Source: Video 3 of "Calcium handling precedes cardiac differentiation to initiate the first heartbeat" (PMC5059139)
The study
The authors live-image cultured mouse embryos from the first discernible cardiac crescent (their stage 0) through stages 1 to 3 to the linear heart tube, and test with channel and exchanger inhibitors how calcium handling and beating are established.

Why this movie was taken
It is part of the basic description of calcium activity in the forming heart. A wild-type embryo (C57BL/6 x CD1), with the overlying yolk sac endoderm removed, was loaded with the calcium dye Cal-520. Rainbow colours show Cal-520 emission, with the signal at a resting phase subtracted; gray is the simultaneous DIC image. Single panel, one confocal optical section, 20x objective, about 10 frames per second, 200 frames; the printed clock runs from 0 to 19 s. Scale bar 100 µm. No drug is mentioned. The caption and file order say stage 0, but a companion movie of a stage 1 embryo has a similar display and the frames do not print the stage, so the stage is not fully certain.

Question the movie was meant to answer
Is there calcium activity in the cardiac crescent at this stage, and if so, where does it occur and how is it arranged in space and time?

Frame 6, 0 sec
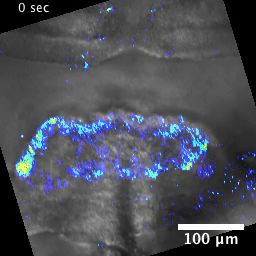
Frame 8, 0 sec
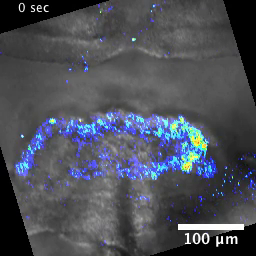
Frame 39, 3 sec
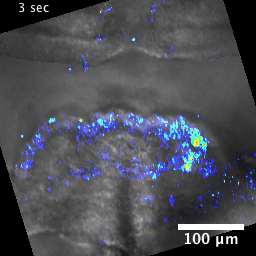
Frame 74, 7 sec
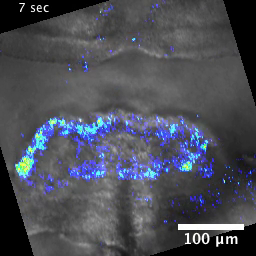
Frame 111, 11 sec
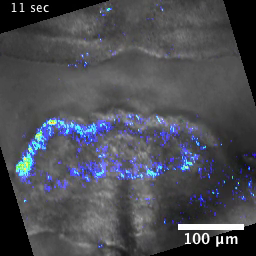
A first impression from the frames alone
The arch wave repeatedly shows its front near the same midline site while the inner band carries excitation past it. In early-phase frames from different beats (103, 177, 200) the outer-arch signal ends close to the midline, near a visible dip in the DIC contour. In 103 and 200 the band is already raised at or past the midline. In 111, 148 and 178 the band and the inner end of the far flank are raised while the arch beyond the midline is weak. The notes establish the band's lead. The added point is that the front lies near a structural step, which suggests a fixed conduction delay where the two sides join. Poor coupling or less mature cells there are guesses. If so, the far arch may be excited partly backwards from the inner end of the flank.

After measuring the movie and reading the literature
Early heart wave slows near midline
In one very young beating mouse heart, the calcium wave slowed just before the midline on its front edge in all 26 beats measured, while an inner strip of the same heart lit up earlier, although a single optical slice cannot tell whether this is a real bottleneck or a wave arriving through tissue above or below the slice.

The tests that would settle the cause could not be run: there is no three-dimensional, voltage, connexin or cutting data, and no second crescent wave among the movies opened. What follows concerns one embryo.

Each calcium wave starts on the image-left flank and reaches the other flank about 160 ms later. The first reader noticed the front on the outer arch stopping near the midline while the inner band was already lit further across. The frames chosen fall at nearly the same moment of the beat, so alone they could not show a stall.

Aligning the beats does show one. The step just short of the midline took a median 58 ms and exceeded the constant-speed expectation of 24 ms in 26 of 26 beats; the band led the arch by a median 52 ms, again in 26 of 26. A control pair on the left flank never exceeded 24 ms. Display clipping and four possible scan directions do not remove the lead. The slow stretch lies on the midline side of the visible dip, not on it.

The meaning is less certain. An oblique wave across one curved sheet explains 91% of the timing. The band near x=100 fires before the band nearer the left flank in 26 of 26 beats, so excitation probably reaches it through tissue outside this plane. Geometry is therefore the leading explanation. It is not complete: a local delay of 24-28 ms at the midline arch improves cross-validated fits, though I placed that term after seeing the data. A real weak junction stays a live rival. Single images in the paper are compatible with it: weaker troponin near the midline at stage 1, and activity confined to one side under partial drug block.

Backward excitation of the far arch is not established. The inner flank end precedes the arch in 25 of 26 beats, but the reversal along the arch itself is about 12 ms, depends on scan direction, and the outer flank fires after the arch in 24 of 26.

The paper states that waves cross the midline, and Figure 2B prints this same embryo as stage 1, its first panel showing the front near the midline. The passages read do not measure it. The files for Videos 2 and 3 appear exchanged. The nearest case of the principle that I opened is slowing at the zebrafish atrioventricular canal. Fast volumetric imaging of several stage 1 embryos, with arch or band cut, would decide.

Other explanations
(1) True local slow zone or weak coupling where the sides join, about 30%. For: 26 of 26 beats slow here; the extra delay term of 24-28 ms improves cross-validation; arch signal falls from 0.36 to 0.14 there. In other embryos of the paper, stage 1 troponin staining looks weaker near the midline (Fig 1 supplement 1B) and partly blocked hearts keep activity on one side only (Fig 4C, D); both are my readings of single images. Against: geometry can imitate it; offset from the dip and left of the groove; no coupling measured.
(2) Second early initiation site or caudal pathway at band x=100, about 10%. For: median 22 ms after the left flank (positive in 25 of 26) though about 115 um away. Against: fixed phase to the flank; out-of-plane continuity possible.
(3) Threshold or line-scan artefact as whole cause, under 5%: phase bias 7 ms or less; band lead remains in all four scan directions.
(4) Far arch excited backwards from the inner end of the far flank: a consequence, not established. For: inner flank end (x=179) precedes arch x=142-160 in 25 of 26 beats (median 19 ms), and arch x=169-178 does in 23 of 26 (median 12 ms). Against: 12 ms is close to the control's noise, the sign changes with assumed scan direction, split-half reversal using x=115-160 is only 3-5 ms, and the outer far flank fires after the arch in 24 of 26 beats (median 22 ms).

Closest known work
Nearest opened for this phenomenon: PMC5059139 (source): same embryo and wave in Fig 2B, crossing of the midline stated. New here: the timing map, the slow step and the caudal band lead, in one embryo.
Nearest opened for the principle: PMC5747520 (passages): zebrafish 36-52 hpf calcium mapping, slow conduction at the atrioventricular canal and different speeds at inner and outer curvatures; early linear tube called slow and near-uniform. Differs in species, stage and site.
PMC4285868 (opened, passages): imaging of contractile activity in mouse crescent and tube; no conduction map in the passages read.
PMC6331446 and PMC5731822: abstract openings only, not opened; trabecular geometry and impulse spread at ED9.5-14.5, and crescent morphogenesis.
Fujii 1981, Hirota 1985 (chick, rat optical mapping) and Goss 1952 are cited by the source; I did not find or read them, and they could contain early conduction delays.

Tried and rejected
Rejected: the three-frame argument alone (same beat phase); constant speed along the arch (26 of 26 beats); pure threshold bias; line-scan timing as whole cause; ring-only conduction from the left flank (R2 0.52-0.64). Geometry with no local delay fits worse in cross-validation, but the added term was post hoc. Not resolved: backward excitation of the far arch. Could not be run: repeat in a second crescent movie, 3D path, voltage, connexin staining, cuts. Video 1 motion gave a 3.73-frame period, read as the second harmonic. Ten literature queries found no crescent-stage activation map.

